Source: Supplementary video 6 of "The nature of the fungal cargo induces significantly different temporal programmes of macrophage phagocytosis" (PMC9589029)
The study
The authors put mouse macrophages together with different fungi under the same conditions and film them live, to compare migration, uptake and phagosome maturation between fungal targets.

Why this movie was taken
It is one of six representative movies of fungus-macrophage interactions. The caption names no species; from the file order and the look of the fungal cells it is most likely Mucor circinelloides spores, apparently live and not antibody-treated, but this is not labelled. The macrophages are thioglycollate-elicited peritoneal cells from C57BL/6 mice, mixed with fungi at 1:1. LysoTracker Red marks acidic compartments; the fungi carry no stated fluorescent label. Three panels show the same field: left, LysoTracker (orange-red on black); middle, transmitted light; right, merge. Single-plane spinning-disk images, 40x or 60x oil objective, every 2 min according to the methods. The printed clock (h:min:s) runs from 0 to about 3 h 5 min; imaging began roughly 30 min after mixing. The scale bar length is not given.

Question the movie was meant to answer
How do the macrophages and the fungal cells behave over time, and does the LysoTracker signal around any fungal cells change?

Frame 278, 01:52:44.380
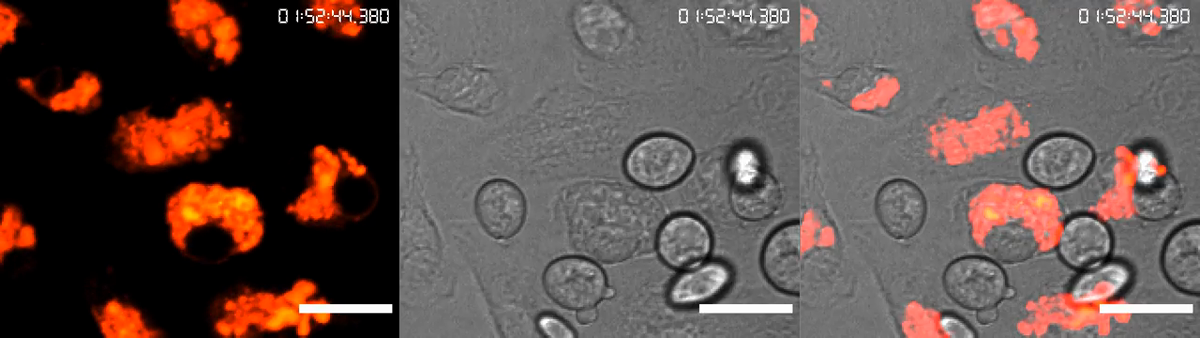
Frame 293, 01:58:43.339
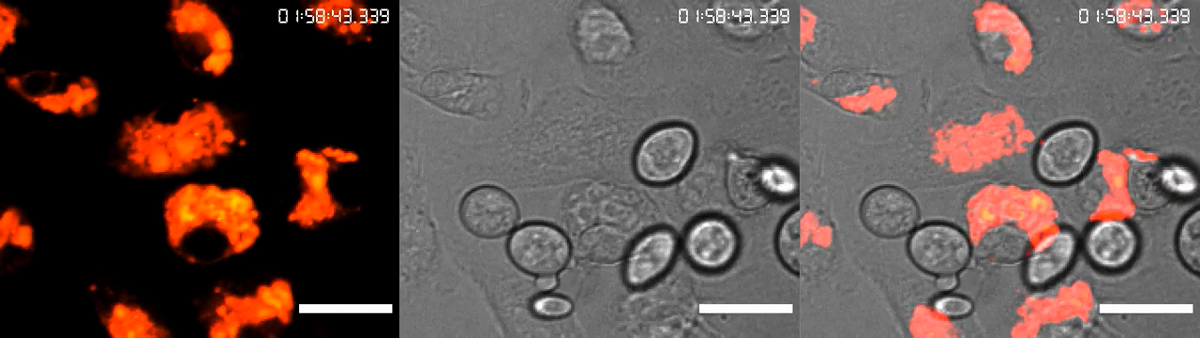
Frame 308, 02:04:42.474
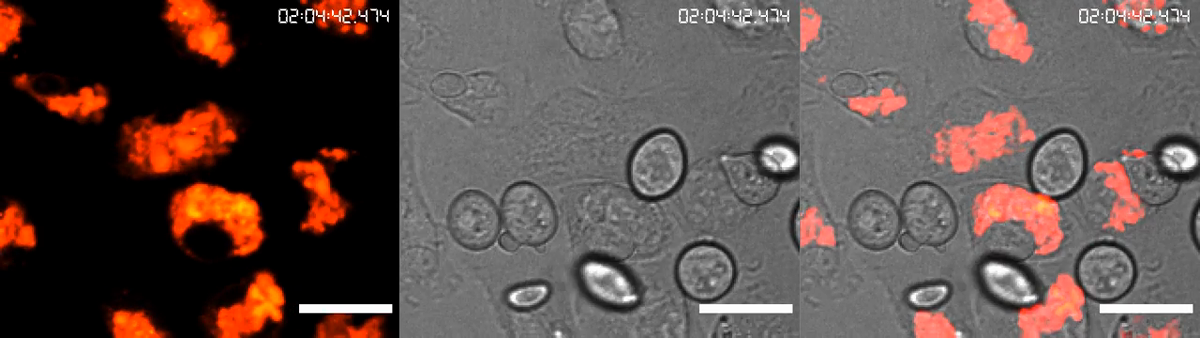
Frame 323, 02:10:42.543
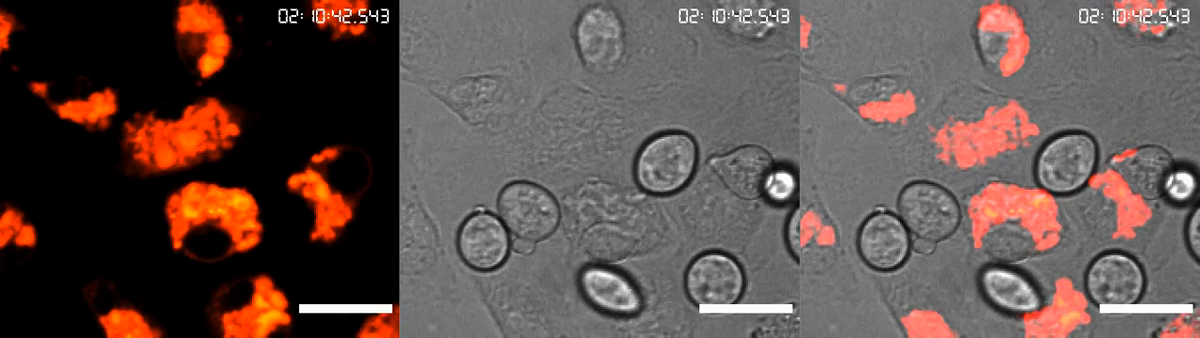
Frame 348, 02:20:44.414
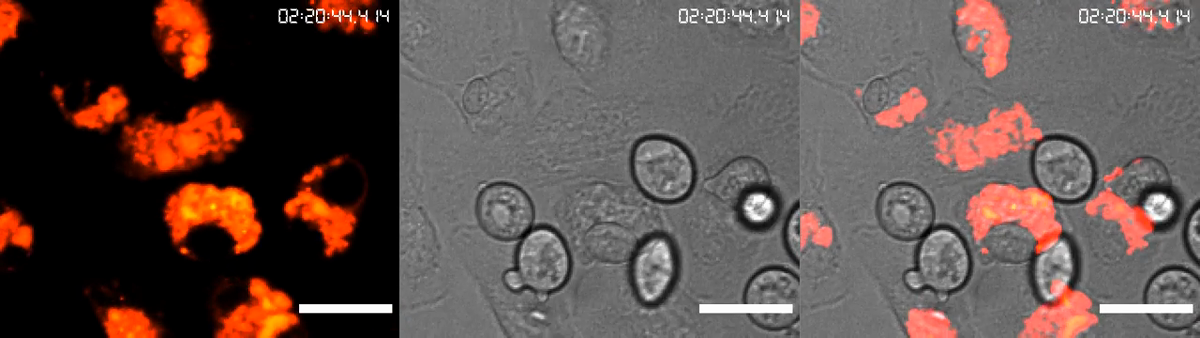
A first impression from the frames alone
The loaded macrophage seems to turn as a unit, carrying cargo, lysosomes and probable nucleus about a quarter turn. Seen: until about 1 h 52 min the granular cell's pointed end faces up, the main lysosome cluster lies beside it, and the rounded host body (probable nucleus region) lies on the side away from the other granular-cell margin. From 1 h 54 min to about 2 h 42 min the tip points toward the former host-body side, the cluster shifts beneath the cargo, and the rounded granular host body with its dark LysoTracker space appears below. All three shift in the same rotational sense. My earlier notes described only the cargo turning and treated the lower dark space as a separate feature. Inference: the host cytoplasm or nucleus-centrosome axis reorients around or with a tightly held phagosome, rather than a spore spinning freely in a loose vacuole. This also gives a biological source for rims coming and going in a single plane. The tip swings faster than the nucleus settles, so the cargo may lead.

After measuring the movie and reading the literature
Fungus-loaded macrophage turns a quarter turn as one
In one cell, seen once, a rounded macrophage holding a large pointed fungal cell turned about 90-100 degrees in roughly 45 minutes, with the fungus and the lysosome cluster keeping their places relative to each other; the cause was not tested.

This is one turn in one cell, and the tests that would establish its mechanism (membrane, nuclear and centrosome labels, z-stacks, cytoskeletal intervention) cannot be run on this movie.

The right-hand macrophage is rounded and holds one large, pear-shaped granular fungal cell. Until about 1 h 45 min its point faces up, a triangular lysosome cluster lies to its left, and a faint round host body lies beyond. Between about 1:46 and 2:31 the arrangement turns counter-clockwise on screen, then stops.

Two channels agree. Registration of the LysoTracker cluster gave +103 degrees from frame 258 to 372. The fungal tip, picked by hand in brightfield, turned about 90 degrees, and the direction from phagosome to cluster turned 84 degrees. Over 20 picks tip and cluster move together with r = 0.988 and an offset SD of 5 degrees. Turning brightfield back by the lysosome angle alone restores tip, phagosome and host body to about the same places by eye. During this bout the fungus was not spinning in a loose vacuole, so the observation is confirmed.

Some measurements go the other way. Earlier, the cluster swung 29 degrees one way and back; the phagosome's position followed but the tip angle did not clearly do so (r = 0.29, nine picks). A permanent lock is therefore not shown. One neighbour's cluster swung up to 48 degrees before ending at +18. Net turn of the studied cell over the movie ranges from 83 to 108 degrees by method.

The interpretation is partly supported. Turning together is seen; cargo leading is not. That the round body is the nucleus, and that the membrane turns too, are inferences. Rims also dim outside the turn, so focus explains them more simply. An out-of-focus spore lies over the phagosome as the turn begins, which may be a push or coincidence.

No loaded cell turning as a unit was seen in the other five movies. Two well-registered lysosome clusters there turned 49 and 62 degrees, so reorientation as such is not special; the studied cell had the largest turn of 32. A hint of shared handedness vanished on a finer pass.

The source paper gave no hit on rotation, and Figs 2, 5 and 7 do not show it; other figures were judged from titles. The nearest paper opened tracks rotation of small phagosomes in macrophages (PMC9512794); nucleus and cytoplasm turning together is known in epithelial cells (PMC12387757). What remains is a clean single example with a large fungal cargo.

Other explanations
1) Spore spinning in a loose vacuole during the turn: about 3%; the lysosome cluster turned by about the same angle. Some slip before the turn remains possible. 2) Cargo leads and drags the nucleus: about 7%; offset shows no consistent lead, but hand picks and 2 min sampling would hide a short lag, and nuclear timing was not measured. 3) Contents turn inside a fixed membrane: about 30%; untested without a membrane label. 4) External push: a bright out-of-focus spore lies over the tip and phagosome from about f244 to f300 and the turn starts at about f263; one event, about 25% as a contributor, untested. 5) Ordinary repolarisation or pivoting of a rounded macrophage: about 50% as the cause, untested; other cells also reorient their lysosomes. 6) Stage rotation, splicing or display artefact: under 2%. Rivals 3-5 concern mechanism and overlap.

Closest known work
Nearest opened: PMC9512794, which measures translation and rotation of 1 um sensor-bearing phagosomes in macrophages and links them to microtubule transport and maturation. Same: phagosome rotation in a macrophage. Differs: small cargo within the cell, not a large cargo turning with the cell contents. PMC12387757 (opened): nucleus, cytoplasm and beads on the dorsal membrane rotate together in Caco-2 cells, clockwise, for over 8 h. Same: contents turning together. Differs: persistent, chiral, epithelial, no cargo. PMC10581180 (opened): folding of Candida hyphae; no rotation found in passages read. PMC6687134 (opened): Mucor with macrophages; no rotation hit. PMC10942803 (listing only): organelle positions and chirality in myoblasts. What is left as new: one example of a large fungal phagosome turning with the lysosome cluster in a single bout.

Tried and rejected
Tip leads: no consistent lead. Shared handedness of macrophage rotation: suggested by a coarse half-rate pass, lost at near-native cadence with a mirror control: 17 positive and 15 negative of 32, sign p 0.86; 14 and 11 of 25 well-registered, p 0.69. Large turns in movies 1 (89,125), 2 (56,31) and 4 (291,289): poorly registered (28-58% of steps above 0.9) and two changed sign between passes, so not counted. Neighbour control in a check used boxes that lost or swapped the clusters (including a false 80 deg turn, lowest score 0.33); replaced by checks. A pivot point was not drift-corrected and is not used.

